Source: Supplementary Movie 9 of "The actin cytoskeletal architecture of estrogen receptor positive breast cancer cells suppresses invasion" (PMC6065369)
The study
The authors examine how estrogen receptor activity affects the actin cytoskeleton, edge movement and invasion of human breast cancer cells, and what the actin regulator EVL, an Ena/VASP family protein, does in this.

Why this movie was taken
It compares MCF7 cells without added EVL (left, "Control") and overexpressing EVL (right, "EVL OE") before and after a ROCK inhibitor (Y-27632, 75 µM), used to inhibit myosin contractility. A companion movie uses 50 µM. Live TIRF microscopy, which shows the part of the cell close to the glass. Lifeact, which labels F-actin, is black; MLC-mRuby2 (myosin light chain), used to mark contractile actin bundles at the cell edge, is magenta. EVL is green, shown only in the small inset of the right panel. One frame every 20 s; inhibitor added at 10 min; the printed clock (h:mm:ss) runs from 0:00:00 to 0:40:00. Scale bars 10 µm.

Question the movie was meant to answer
How do actin, myosin light chain and the cell edge behave before and after ROCK inhibition, and does this differ between control and EVL-overexpressing cells?

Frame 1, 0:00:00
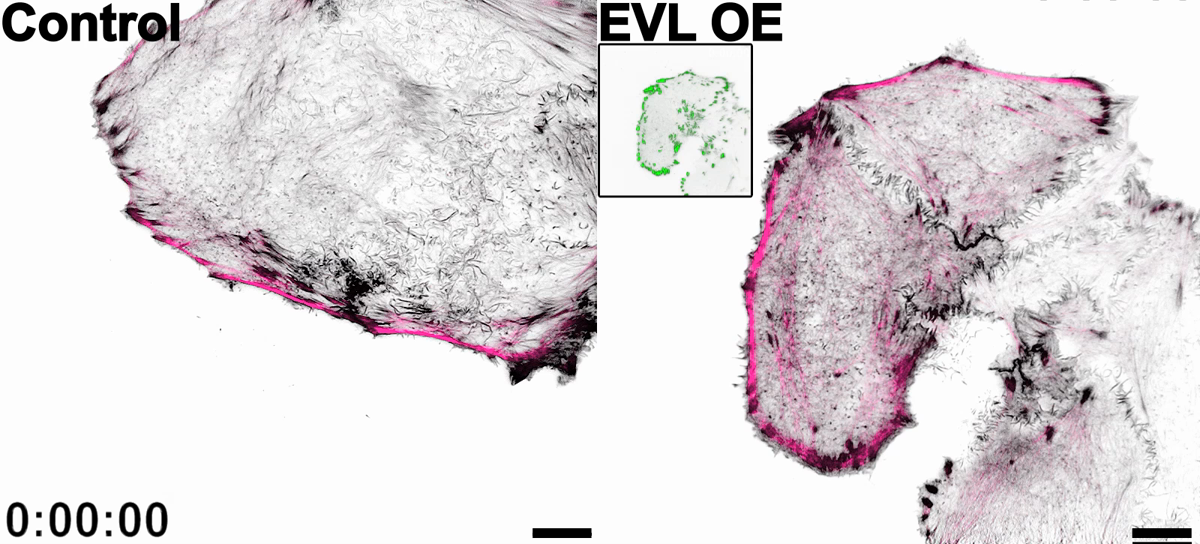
These MCF7 cells sit in epithelial groups, and their free edges are set by two opposing actin systems. Polymerising actin pushes the membrane outward, while actin bundles carrying myosin II run parallel to the edge and pull it taut between adhesions. ROCK sustains that pull by keeping myosin light chain phosphorylated, directly and by inhibiting myosin phosphatase. Ena/VASP proteins elongate actin filaments at barbed ends, so extra EVL could favour protrusion; in Src-transformed breast epithelial cells, however, EVL sits at stress-fibre tips and supports their loading with phosphorylated myosin (PMC5440822). Adding Y-27632 at 10 min will test how far myosin contractility restrains the edge.

Before the drug, both edges look contractile. In the control, MLC marks a thin, nearly continuous bundle along the lower free edge, which is smooth apart from short spikes and an actin-rich protrusion at one corner; short, curved actin filaments fill much of the ventral cortex behind it. The EVL-overexpressing cells have MLC bundles around most of their outer margin, scalloped between dense actin foci that are probably adhesion anchors, with only a small scrap of actin projecting at the upper cell's crest. EVL concentrates in patches along that margin and around the contacts between cells. The contacts carry jagged actin but little MLC, while finer MLC bundles run through the left cell's body, so contractile actin is strongest at the margin but not confined to it. One frame cannot show whether either edge is moving.

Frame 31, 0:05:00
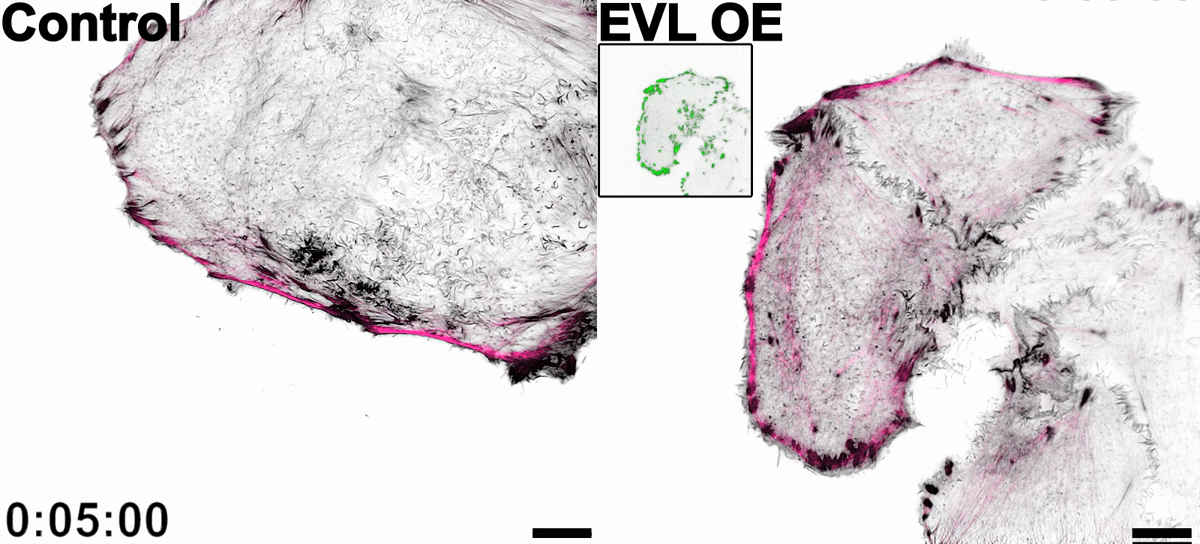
Before the drug, both edges are holding position: the contractile bundles stay under load while actin behind them keeps turning over. In five minutes neither free margin shows sustained advance or retreat. The control's MLC bundle keeps its line and its anchor points, and the EVL cells keep their scalloped outline, with only small spikes coming and going. That fits a balance between myosin pull and polymerisation, although a static edge alone does not measure tension.

The control's cortex is far from static. The dense actin patch behind the bundle breaks up as neighbouring patches assemble, so actin density shifts along the cell while the edge beside it stays still. With little MLC in them, these patches are probably local bursts of polymerisation, perhaps Arp2/3-driven, rather than contractile foci.

In the EVL cells, junctional actin rearranges and MLC dims somewhat, especially in internal bundles; bleaching could contribute. EVL remains in its marginal patches.

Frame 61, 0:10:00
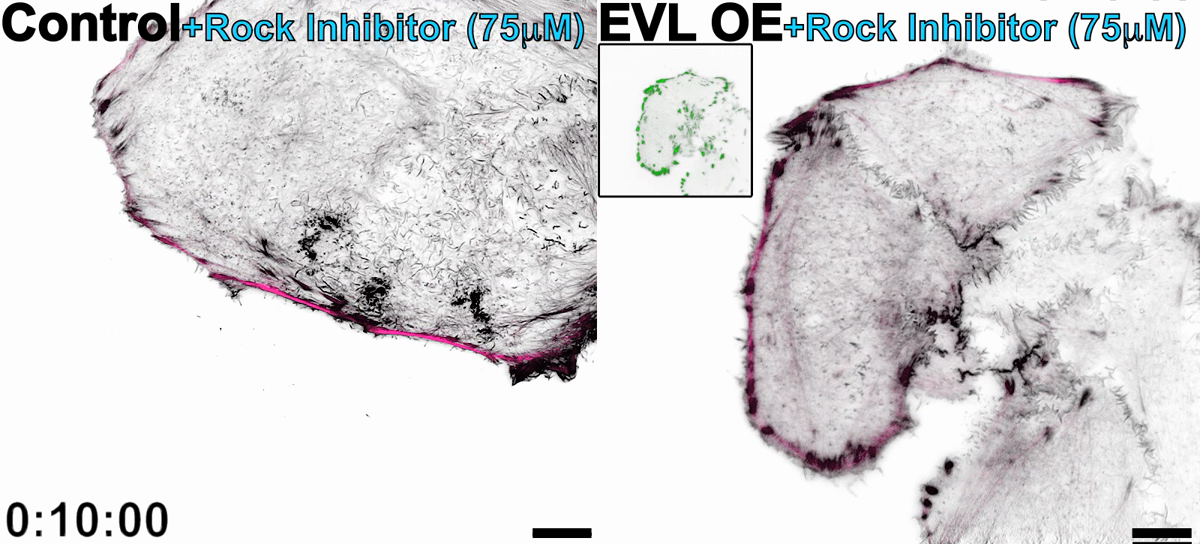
The control's free edge enters the drug still tethered, while the EVL cells have already lost much of their marginal MLC signal. Along the control's bundle, peak MLC keeps about 90% of its starting strength, although fine bundles behind it fade between 9 and 10 min. At the EVL cells' left margin, MLC drifts down to about 60% by 8:40 and then drops to 40% by 10 min, as interior bundles fade too. Bleaching and a slow loss of focus probably explain part of this, because EVL dims and actin softens in the same cells. The step that both groups share from about 9 min could mean that Y-27632 arrived slightly before its nominal time. Neither outer edge has moved, so this early MLC loss has not yet released it.

The control's actin patches resolve into three separate clusters, one newly assembled farther along the bundle and another opening into an arc. This travelling, MLC-poor assembly began before the drug and suggests self-propagating polymerisation.

From about 7 min a pale sheet carrying faint, diffuse MLC protrudes into the gap beside the left EVL cell, and actin strands now span part of it. Protrusion there needs no drug. Marginal EVL stays in place.

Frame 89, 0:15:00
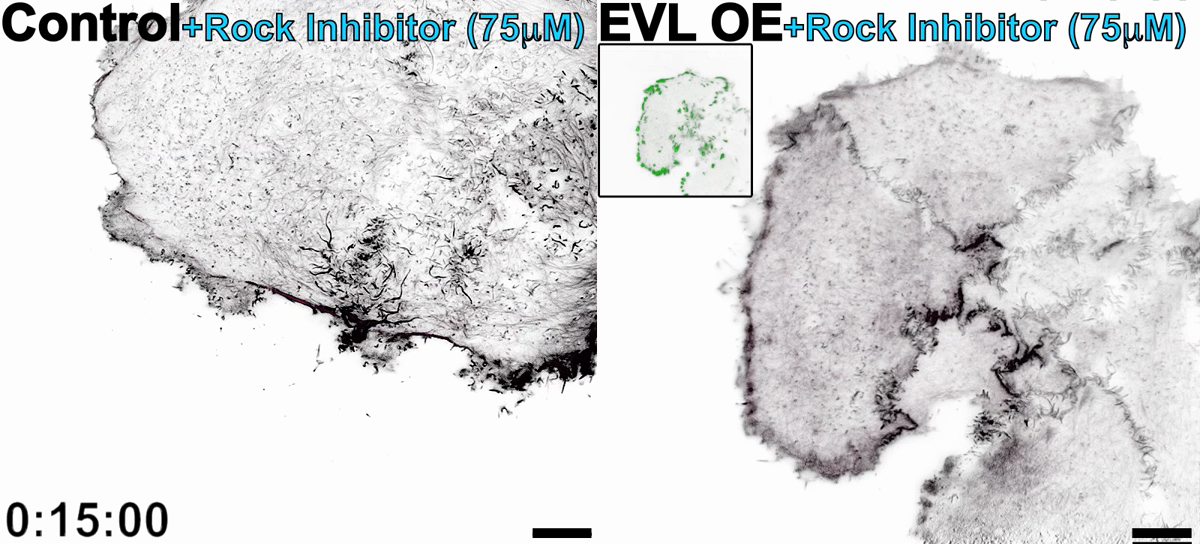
Inhibiting ROCK releases the myosin brake on the control's free edge, and polymerising actin pushes through. MLC leaves the marginal bundles first: its peak in the control roughly halves every 80 s, to under a tenth by 15 min, far faster than the earlier decline, so bleaching alone is unlikely. The EVL margin empties over the same minutes, and its MLC stays low as actin detail there sharpens again, so focus is not the whole cause. Protrusion follows. From about 12 min the control sends ruffling, actin-rich lobes past its bundle at separate sites, reaching about 4 to 6 µm by 15 min, while an actin cable with traces of MLC still spans the gaps. Local breaches probably open where tension or anchorage fails first; ROCK inhibition could also favour Rac and cofilin activity.

The EVL cells lose most dense actin foci, as expected for adhesions that need tension. Their outer margin turns fringed but mostly advances a micrometre or less, whereas the pale sheet fills more of the inner gap. It meets the left cell at a jagged contact, so it may belong to a paler neighbour. EVL persists in marginal patches, so its retention there does not require normal MLC levels.

In the control's cortex, clusters near the bundle loosen into long, curved actin bundles, by rebundling, new assembly or loss of the surrounding filaments.

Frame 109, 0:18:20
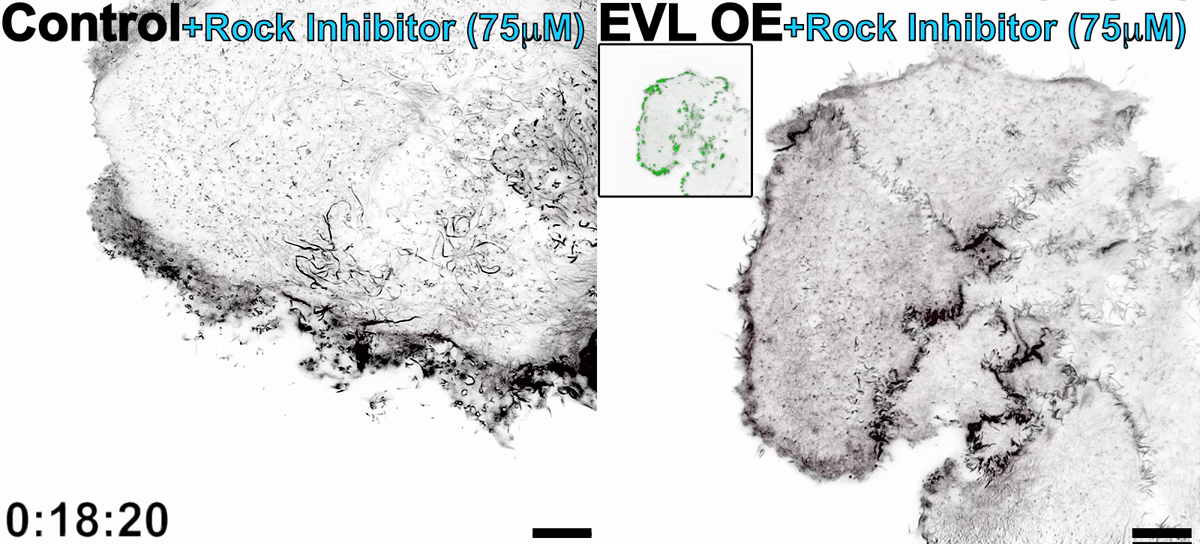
The control's free edge shifts from separate breaches to protrusion along most of its lower margin, as the old contractile boundary gives way. Lobes widen sideways and nearly merge by 18:20, covering gaps the cable still spanned at 17 min, and the lower front now lies about 9 µm beyond the old boundary, roughly twice as far as at 15 min. Only cable fragments with traces of MLC remain. The new zone is full of short, curled actin bundles, and isolated patches appear ahead of it, probably ruffles touching the glass, since TIRF misses lifted membrane. The upper side margin stays smooth and has not moved, so losing contractility does not release every edge equally.

Most of the EVL cells' outer margin stays fringed and nearly stationary with EVL still in place, while the pale sheet keeps narrowing the inner gap. Low MLC alone therefore does not produce broad protrusion at that margin; EVL-rich actin or adhesions may restrain it.

The control's dense cortical cluster dissolves, leaving fewer, longer bundles, which selective disassembly or bundling could explain.

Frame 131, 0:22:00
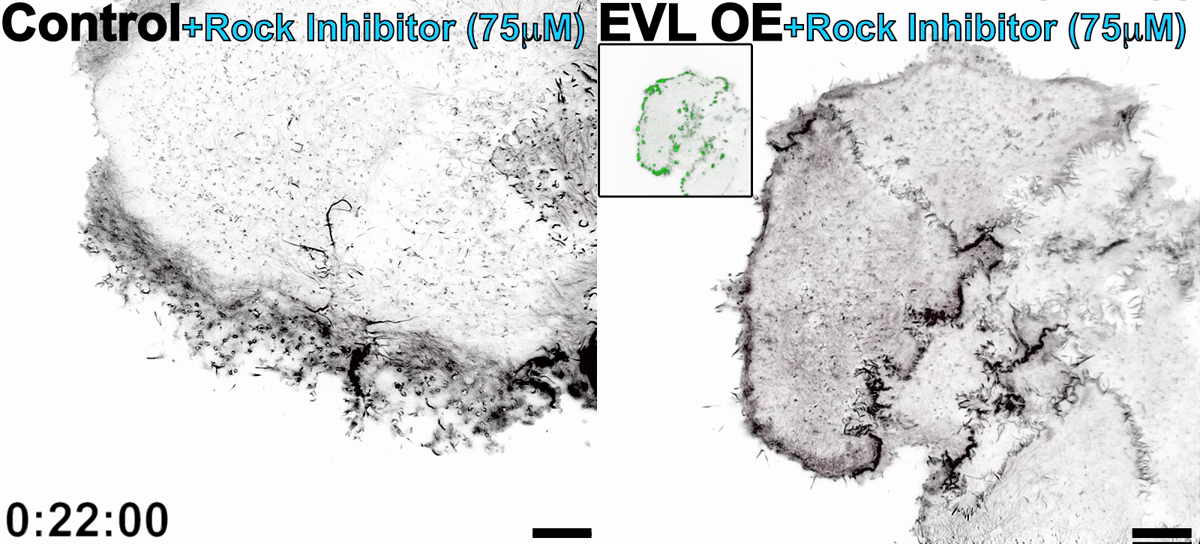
Having lost its contractile boundary, the control cell is now rebuilding its free margin as a broad lamella. The farthest tip barely gains ground while slower stretches advance several micrometres and catch up, so the lower front evens out about 13 µm beyond the old boundary. Behind it, the broken cable gives way to a wide mesh of fine filaments with almost no MLC. The front fills with actin commas and rings about a micrometre across, which could be ruffle folds touching the glass or podosome-like adhesions; without an adhesion marker, I can't tell. One thick bundle lengthens outward, nearly perpendicular to the old cable.

In the control's interior, one cluster of curved bundles disappears and the other shrinks to a hooked bundle and a few remnants, so net disassembly is the better explanation.

Most of the EVL cells' outer margin still barely moves, and EVL stays there, but two places now protrude: a tuft on the left cell, and a low lobe at the upper cell's crest that has grown to about 4 µm deep and 13 µm wide and is dotted with small actin foci. The margin can thus yield locally. The pale sheet has nearly closed the inner gap. The cells' weak, diffuse MLC signal is consistent with dispersed myosin.

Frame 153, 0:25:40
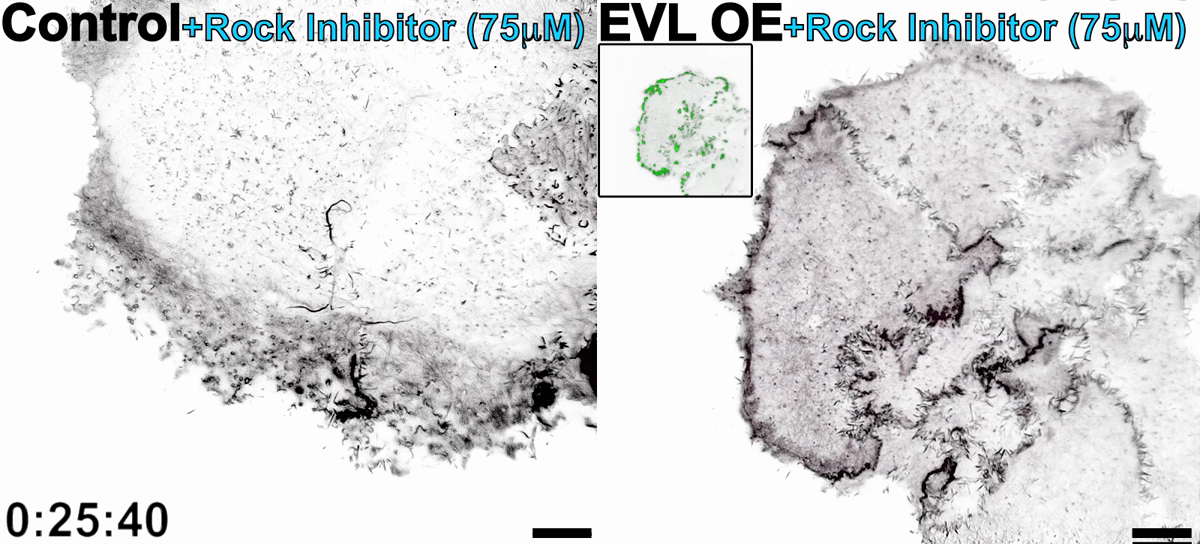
The control keeps spreading without its contractile boundary, and its lamella is maturing from a punctate front into a thinner actin meshwork. Protrusion is strongest at the side end of the free margin, which gains about 5 µm, but the lower front also gains 3 to 4 µm. Behind them, many commas and rings give way to a diffuse, paler mesh. This turnover fits transient ruffles or adhesions, but doesn't decide between them.

The thick outward bundle is probably a cell–cell contact: it lines up with the hooked bundle through a faint seam bearing short side filaments, and the old cable's remnants flank it. Its inner part thins and frays while actin accumulates at its bent outer foot, so the junction may be remodelling as both lamellae advance.

Most of the EVL cells' outer margin, with its EVL patches, stays within about 2 µm of its old line. The exceptions are the left tuft, the crest lobe and a thin, pale lamella appearing outside the actin line at the left cell's lower end, which could be that cell's or an underlying neighbour's. Inside, jagged actin along the left cell's contact bows into spiky arcs around the pale sheet, so extension there has become contact remodelling, perhaps with overlap.

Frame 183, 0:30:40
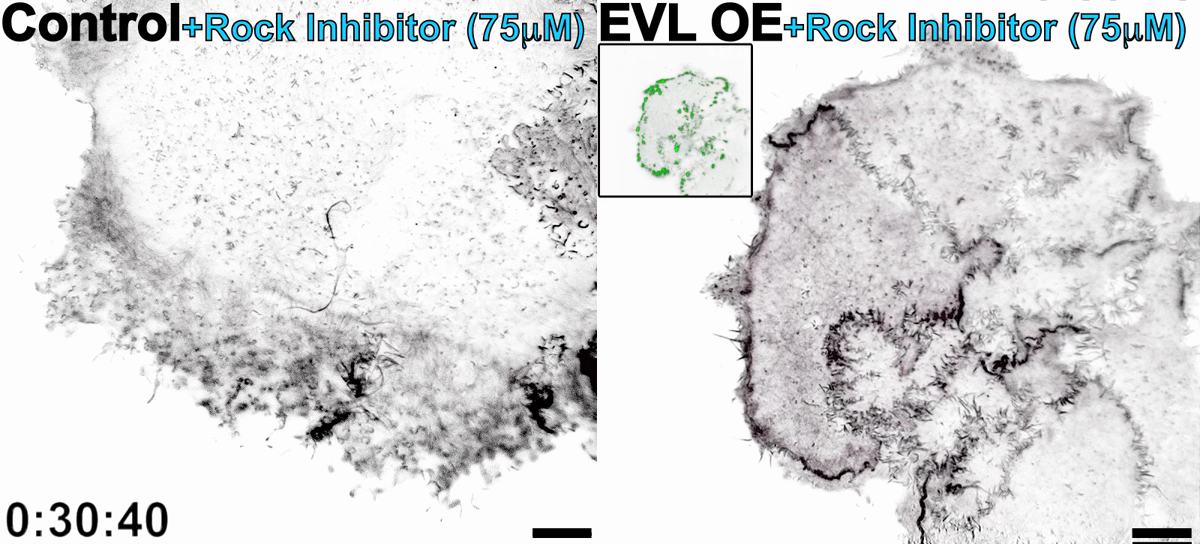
Twenty minutes after the drug, the control is still spreading, and the last pieces of its old contractile boundary are coming apart. The lower front gains about 4 µm through ruffling, at least as much as the side end, so protrusion is no longer strongest at one site. One cable remnant fades, and the other thins and joins the hooked bundle in a single slender arc. Without myosin to bundle and tension them, such filaments probably unravel or disassemble.

The presumed cell–cell contact supports that reading. Its thick bundle breaks into a frayed inner clump with splayed filaments and an outer foot that shifts outward with the front. A similar dense patch farther along the edge elongates the same way, so contact actin may be carried or rebuilt as neighbouring lamellae advance.

Most of the EVL cells' outer margin still holds, with EVL in place and fine spikes along it, while the left tuft reaches about 5 µm and the crest lobe deepens to a similar size. Inside, the spiky arc rounds into a larger loop bowed into the left cell, consistent with a neighbour's sheet pushing or overlapping, while a lower loop of junctional actin collapses into a line.

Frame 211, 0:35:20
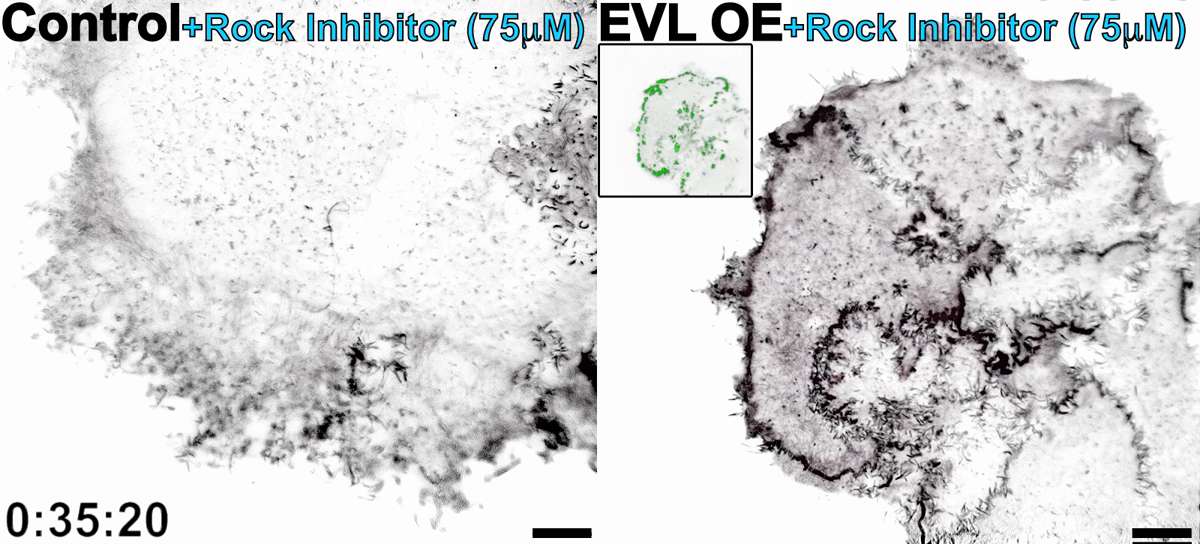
The control is losing the last of its old cable while its lamella keeps advancing at much the same overall rate. The slender arc fades along its lower part, leaving only a short remnant of the hooked bundle, which fits disassembly without myosin tension. The corner between lower and side fronts gains about 4 µm, the rest less, and the smooth side recess is now narrowing from both ends. At the presumed contacts, dense actin clumps fray and split. One inner clump regroups as a short branched bundle while its outer foot pales, suggesting local rebuilding rather than only passive outward transport.

The EVL cells' activity is strongest at their contacts, while most of the outer margin stays put with EVL in place; the crest lobe alone pushes out another 2 µm or so. From about 32 min a spiky actin cluster assembles at the contact between the left and upper cells, then opens into a ring several micrometres across. It resembles the larger loop, which persists, so a second sheet may be pushing in or overlapping; a ventral actin ring could look similar. Actin darkens in the left and upper cells while the lower neighbour pales and EVL stays level. That is hard to explain by focus alone and suggests local actin accumulation. MLC shows no clear recovery.

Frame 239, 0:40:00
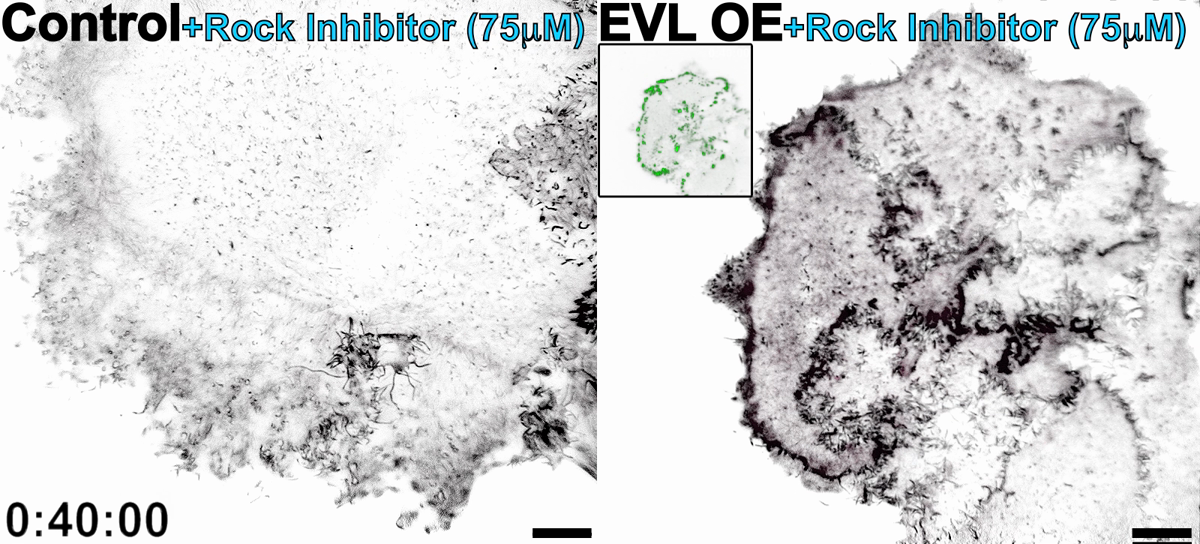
Thirty minutes into ROCK inhibition, the control's free margin has largely become a protrusive lamella. Its upper side recess, which had only begun to narrow, now fills with fine, MLC-poor actin mesh as its own edge spreads and a lobe above closes in. That margin was therefore slow to release rather than permanently resistant. The corner between lower and side fronts gains another 4 to 5 µm, while the rest of the lower front mostly ruffles. The last trace of the hooked bundle, which had formed in the ventral cortex, disappears, while the inner contact clump sprouts long, curved actin bundles beside a short straight bar. Filaments can thus still be bundled locally with little MLC, probably by crosslinkers.

Most of the EVL cells' outer margin keeps its line and EVL patches despite low MLC. It yields at the left tuft and at the upper cell's crest, where the lobe is now about 9 µm deep and 18 µm wide. The newer actin ring keeps widening into a spiky bay around a pale patch, thicker on the left cell's side, and the larger loop persists as its lower rim thickens, both consistent with a sheet pushing in or overlapping. In these two groups, the free edges differ most in how broadly they protrude; EVL-rich actin or adhesions may restrain protrusion, but one example each cannot establish that.

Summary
At these cells' free edges, actin polymerisation pushes outward against contractile bundles in which myosin II, kept active by ROCK, holds the membrane taut between adhesions. From 0 to 10 min both outer margins stayed still while actin behind them kept turning over, although the EVL cells' marginal MLC signal had already dropped to about 40%, partly through bleaching or focus. After Y-27632 arrived, the control's marginal MLC roughly halved every 80 s. From about 12 min its edge broke through the bundle at separate sites. The breaches merged by about 18 min into a lamella whose lower front lay roughly 13 µm beyond the old boundary at 22 min and 26 µm at 40 min, enlarging the cells' visible area by about 80%. Cable fragments persisted as thin bundles and faded between about 28 and 36 min. The side recess was released last. The EVL cells also lost marginal MLC and most dense actin foci, but most of their outer margin moved 2 µm or less and EVL stayed there. It yielded at a tuft on the left cell and a crest lobe that reached about 9 µm. A paler sheet, perhaps a neighbour's, nearly closed the enclosed gap by 22 min, after which contacts were remodelled.

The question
The movie answers the question partly. Both conditions began with actin–MLC bundles along quiet free edges (0:00:00), still visible at 0:10:00 but much dimmer in the EVL cells, and both lost nearly all marginal MLC under ROCK inhibition (0:22:00). Their edges then differed: the control protruded broadly (0:22:00 to 0:40:00), while the EVL cells' outer margin mostly stayed in place and protruded only locally. EVL overexpression therefore did not preserve MLC at this dose, yet outer protrusion remained limited. The companion pair at 50 µM points the same way: the control's visible area grew by about a third, while the EVL free edge mostly advanced a few micrometres. One group per condition and dose, unequal geometry and starting MLC signal, bleaching, focus drift and no vehicle control still prevent firm attribution to EVL.

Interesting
1. Most of the EVL-rich outer margin held with almost no MLC, yet one lobe broke out at the upper cell's crest, where a small scrap of actin already projected before the drug. EVL-linked actin or adhesions may resist protrusion without much myosin, and protrusion may start where that support is already breached. The pattern is clear; its cause is uncertain. Test: image a focal-adhesion marker, displace EVL from the margin and use micropatterned groups.

2. Before the drug, MLC-poor actin clusters formed and dispersed in the control's ventral cortex; afterwards they loosened into curved bundles and vanished. They may be self-propagating polymerisation that depends indirectly on ROCK or tension. I am confident of the sequence, but not of drug dependence. Test: vehicle controls, Arp2/3 inhibition and blebbistatin.

3. Actin loops formed at EVL-cell contacts: one persisted from about 30 min, and another appeared at about 32 min and was still widening at 40 min. Both surround a pale patch bowed into a more strongly labelled cell, so neighbouring sheets may be overlapping or pushing in, though ventral actin rings could look similar. Confidence is low. Test: label neighbours with different membrane markers, add E-cadherin, and combine TIRF with confocal stacks.

